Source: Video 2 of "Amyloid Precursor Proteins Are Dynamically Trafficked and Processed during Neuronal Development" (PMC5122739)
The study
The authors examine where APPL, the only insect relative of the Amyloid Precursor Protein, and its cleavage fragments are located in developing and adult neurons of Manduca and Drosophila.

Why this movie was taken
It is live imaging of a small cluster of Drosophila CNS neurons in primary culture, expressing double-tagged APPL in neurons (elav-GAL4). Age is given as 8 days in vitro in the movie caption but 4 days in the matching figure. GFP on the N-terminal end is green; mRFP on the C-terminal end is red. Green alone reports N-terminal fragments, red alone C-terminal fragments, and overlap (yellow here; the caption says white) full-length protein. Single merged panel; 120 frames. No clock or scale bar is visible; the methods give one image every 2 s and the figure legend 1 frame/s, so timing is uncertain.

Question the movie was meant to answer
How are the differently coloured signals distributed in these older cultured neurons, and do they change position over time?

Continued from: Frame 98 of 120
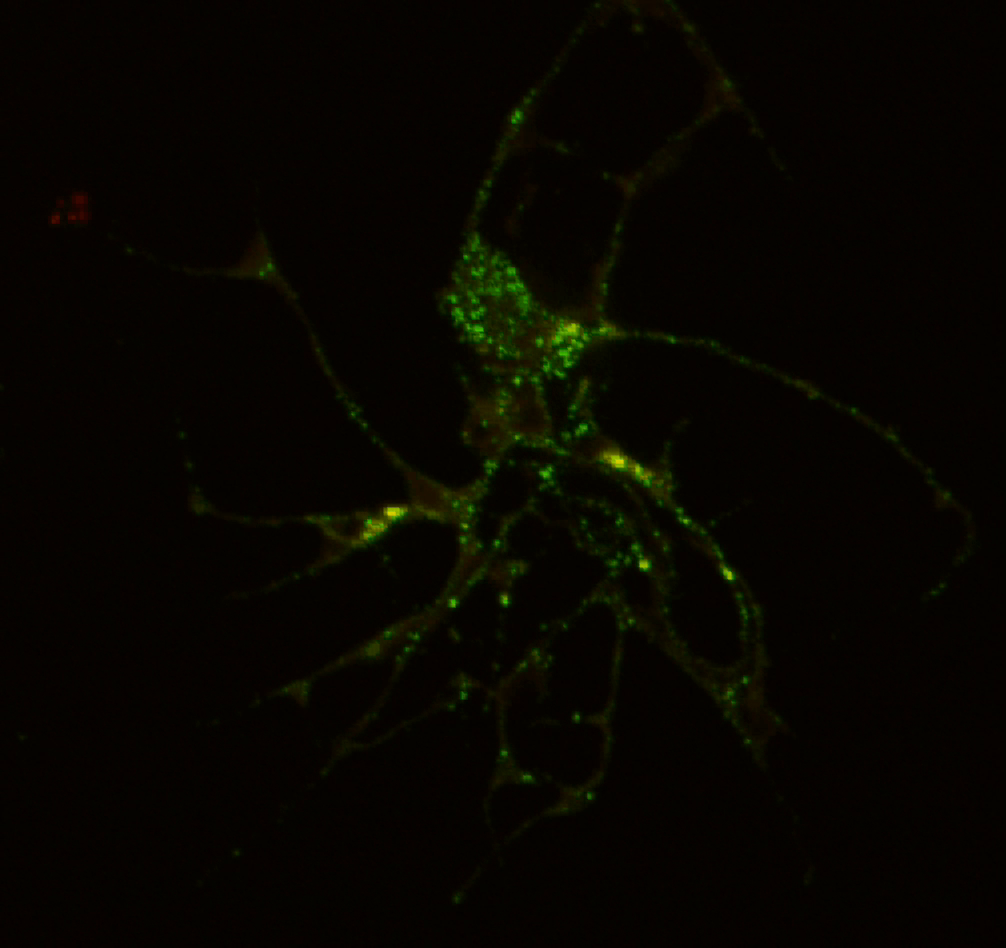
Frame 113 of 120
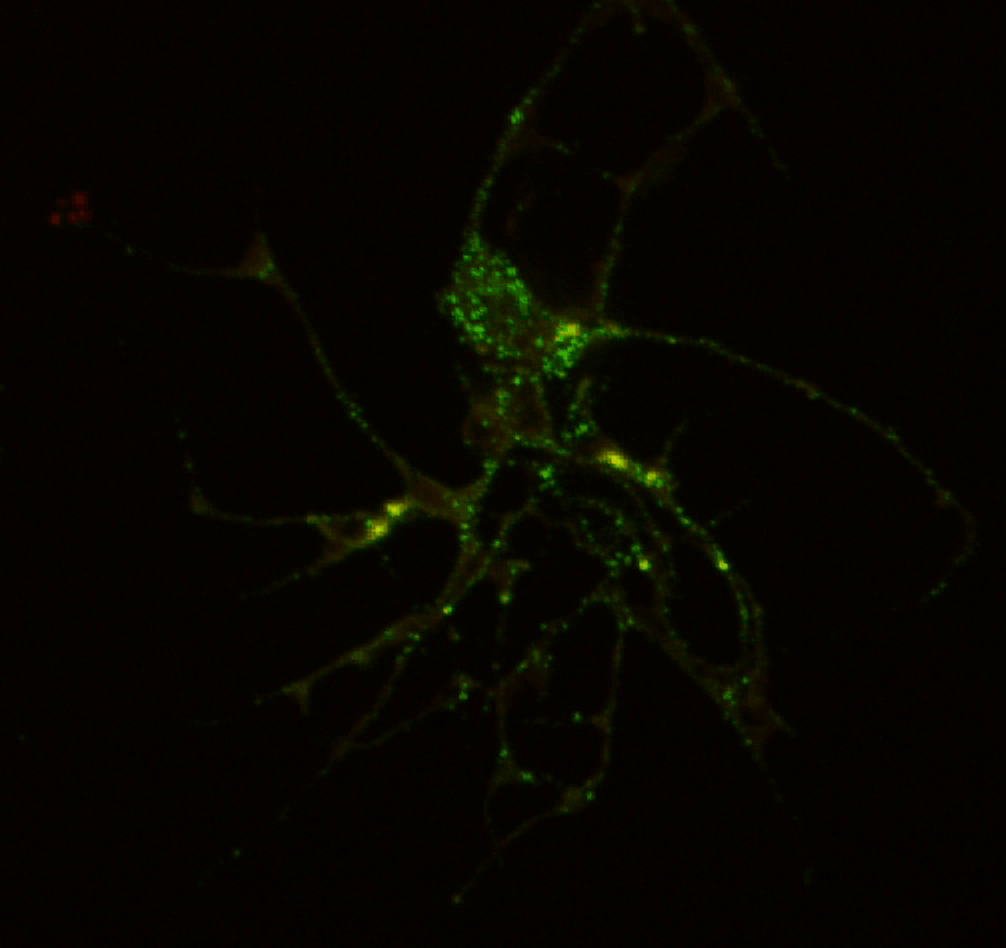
The neurons pull their loosened, double-tagged APPL stores back into compact bodies over roughly 15 to 30 seconds. By the flared branch point, the grainy outer body condenses, loosens again within a few frames, and ends bright and distinct beside its partner, so its dimming was not lasting loss. Below the somata, the blended trail gathers late into a second bright body near a side branch, with a dimmer gap behind it, reversing the earlier blending. The soma-exit patch also becomes denser. Membrane carriers probably cluster and loosen repeatedly around local tethers, although changes in focus could contribute.

In a lower neurite, the GFP-rich punctum that had stepped toward the somata now goes back about two thirds of the way, so one cargo reverses direction. A faint carrier leaves it toward the somata just before, and fainter cargo again moves ahead of it afterwards. In another neurite a double-tagged punctum moves toward the somata late in the interval. Opposite movements at nearly the same time argue against drift of the whole field and fit brief runs by opposing motors. The two tags still rearrange together in the large stores, with no visible separation.

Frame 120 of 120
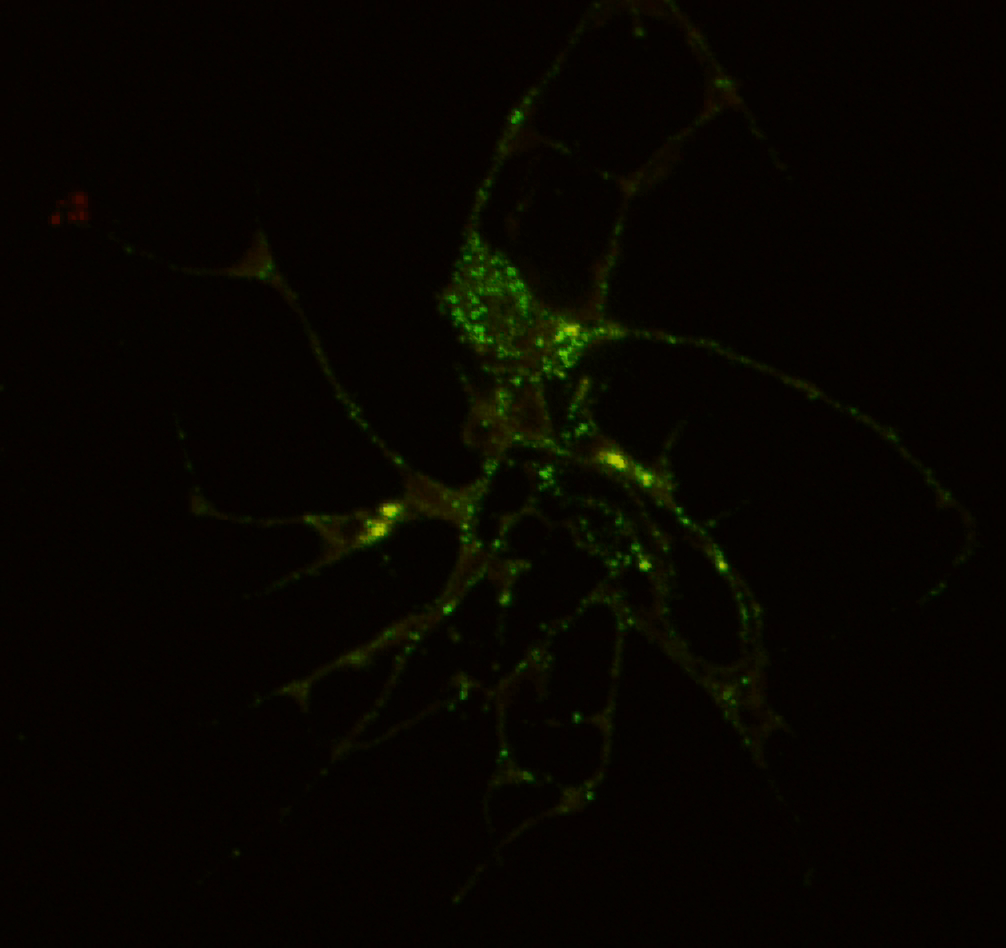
The neurons again reshuffle their double-tagged APPL within existing stores over these last 7 to 14 seconds, without sending it away. Below the somata, the second body stays grainy at first, then lengthens back toward the core over the last few frames, narrowing the gap that had just opened. By the flared branch point, the inner body edges closer to its partner. The soma-exit patch persists but ends slightly smaller and dimmer, which a small focus change could explain.

Over the whole movie, GFP-only puncta stay mostly parked in the large soma and neurites, while the smoother mRFP keeps its place in shafts and branch points even as it fades to about half. This suggests N-terminal and C-terminal fragments occupy largely separate compartments, whereas the shared stores probably hold full-length APPL on loosely tethered membranes. Against this mostly held pool, a few small carriers did travel: one ran toward the somata along most of a long neurite, and others left parked spots and turned back. I never saw the tags visibly part, so most cleavage and sorting probably happened earlier, or below this resolution.

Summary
These cultured Drosophila neurons hold APPL's two ends in partly separate pools. GFP-only puncta pack the largest soma and dot the neurites, while smoother mRFP fills the small somata, shafts and branch points. The large double-tagged stores probably hold intact APPL, or both fragments together, on clustered membranes. Over roughly 2 to 4 minutes most of this material stays where it is, but a few small carriers travel. In frames 21–29 a GFP-rich carrier runs toward the somata along most of a long neurite, about two cell-body lengths in 8–16 s. Other carriers leave parked spots, move less than one cell-body length and turn back. By the flared branch point, one compact store stretches at about 22–44 s, is two bodies from about 26–52 s, loosens at about 97–194 s, and ends as two again. The largest soma keeps a double-tagged patch at its neurite exit from the start; it loses mRFP for about three frames near 35–75 s and otherwise changes mainly in shape. Below the somata, material shifts between a bright core and its trail. Across the cells mRFP fades to about half while GFP keeps nearly nine tenths, and the mRFP pattern holds. This is probably photobleaching, so fading alone is not evidence of C-terminal loss.

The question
The movie answers this largely. The distribution is fairly clear: frame 1, before mRFP fades, shows GFP-only puncta, smoother mRFP-rich regions and a few strong double-tagged stores, and the same layout persists in frame 120. Positions do change. Frames 1, 23, 53, 98 and 120 show the branch-point store stretching, splitting, loosening and regrouping. Small carriers move both toward the somata (frames 21–29, 74–80, 87–93) and away from them (frames 48–62, 103–108), and some reverse. Such runs are a minority: several long neurites show none at all. I saw no separation of the tags. The movie cannot show that each signal is a particular fragment, because mRFP maturation and fading, GFP quenching and crowding affect overlap, and weak mRFP in small moving carriers is hard to judge. The uncertain timing and missing scale prevent absolute speeds, and one culture cannot show an effect of age.

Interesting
First, neighbouring somata differ: the largest is packed with GFP-only puncta, while the smaller ones are mostly smooth mRFP. They may differ in APPL cleavage, endolysosomal storage or expression level. I am confident of the pattern, not the cause; focal depth may contribute. Z-stacks with cell-type, Rab7 and lysosomal markers, plus secretase inhibition, would test this.

Second, the branch-point store repeatedly splits and regroups within the same neurite widening, moves as a pair toward the somata in frames 84–93, and appears to release a small punctum in frames 49–52. It could be an endosome or Golgi-outpost cluster held by tethers or opposing motors. I am confident it rearranges, less so that motors drive it or that the punctum budded from it. Organelle markers, kinesin or dynein knockdown, and fast volumetric imaging would test this and exclude focus changes.

Third, traffic in one long neurite is uneven: one carrier covers most of its length inward in a few seconds, while another creeps outward and then snaps back. APPL moves toward the soma in adult fly giant fibre axons (PMC6640005), so the fast run may be retrograde, dynein-driven return. I am confident of the movement, moderately so of the motor, because the neurite's identity is unknown. Labelled microtubule ends and dynein knockdown, with faster two-channel imaging, would show which motor acts and whether the carrier holds intact APPL or its N-terminal fragment.

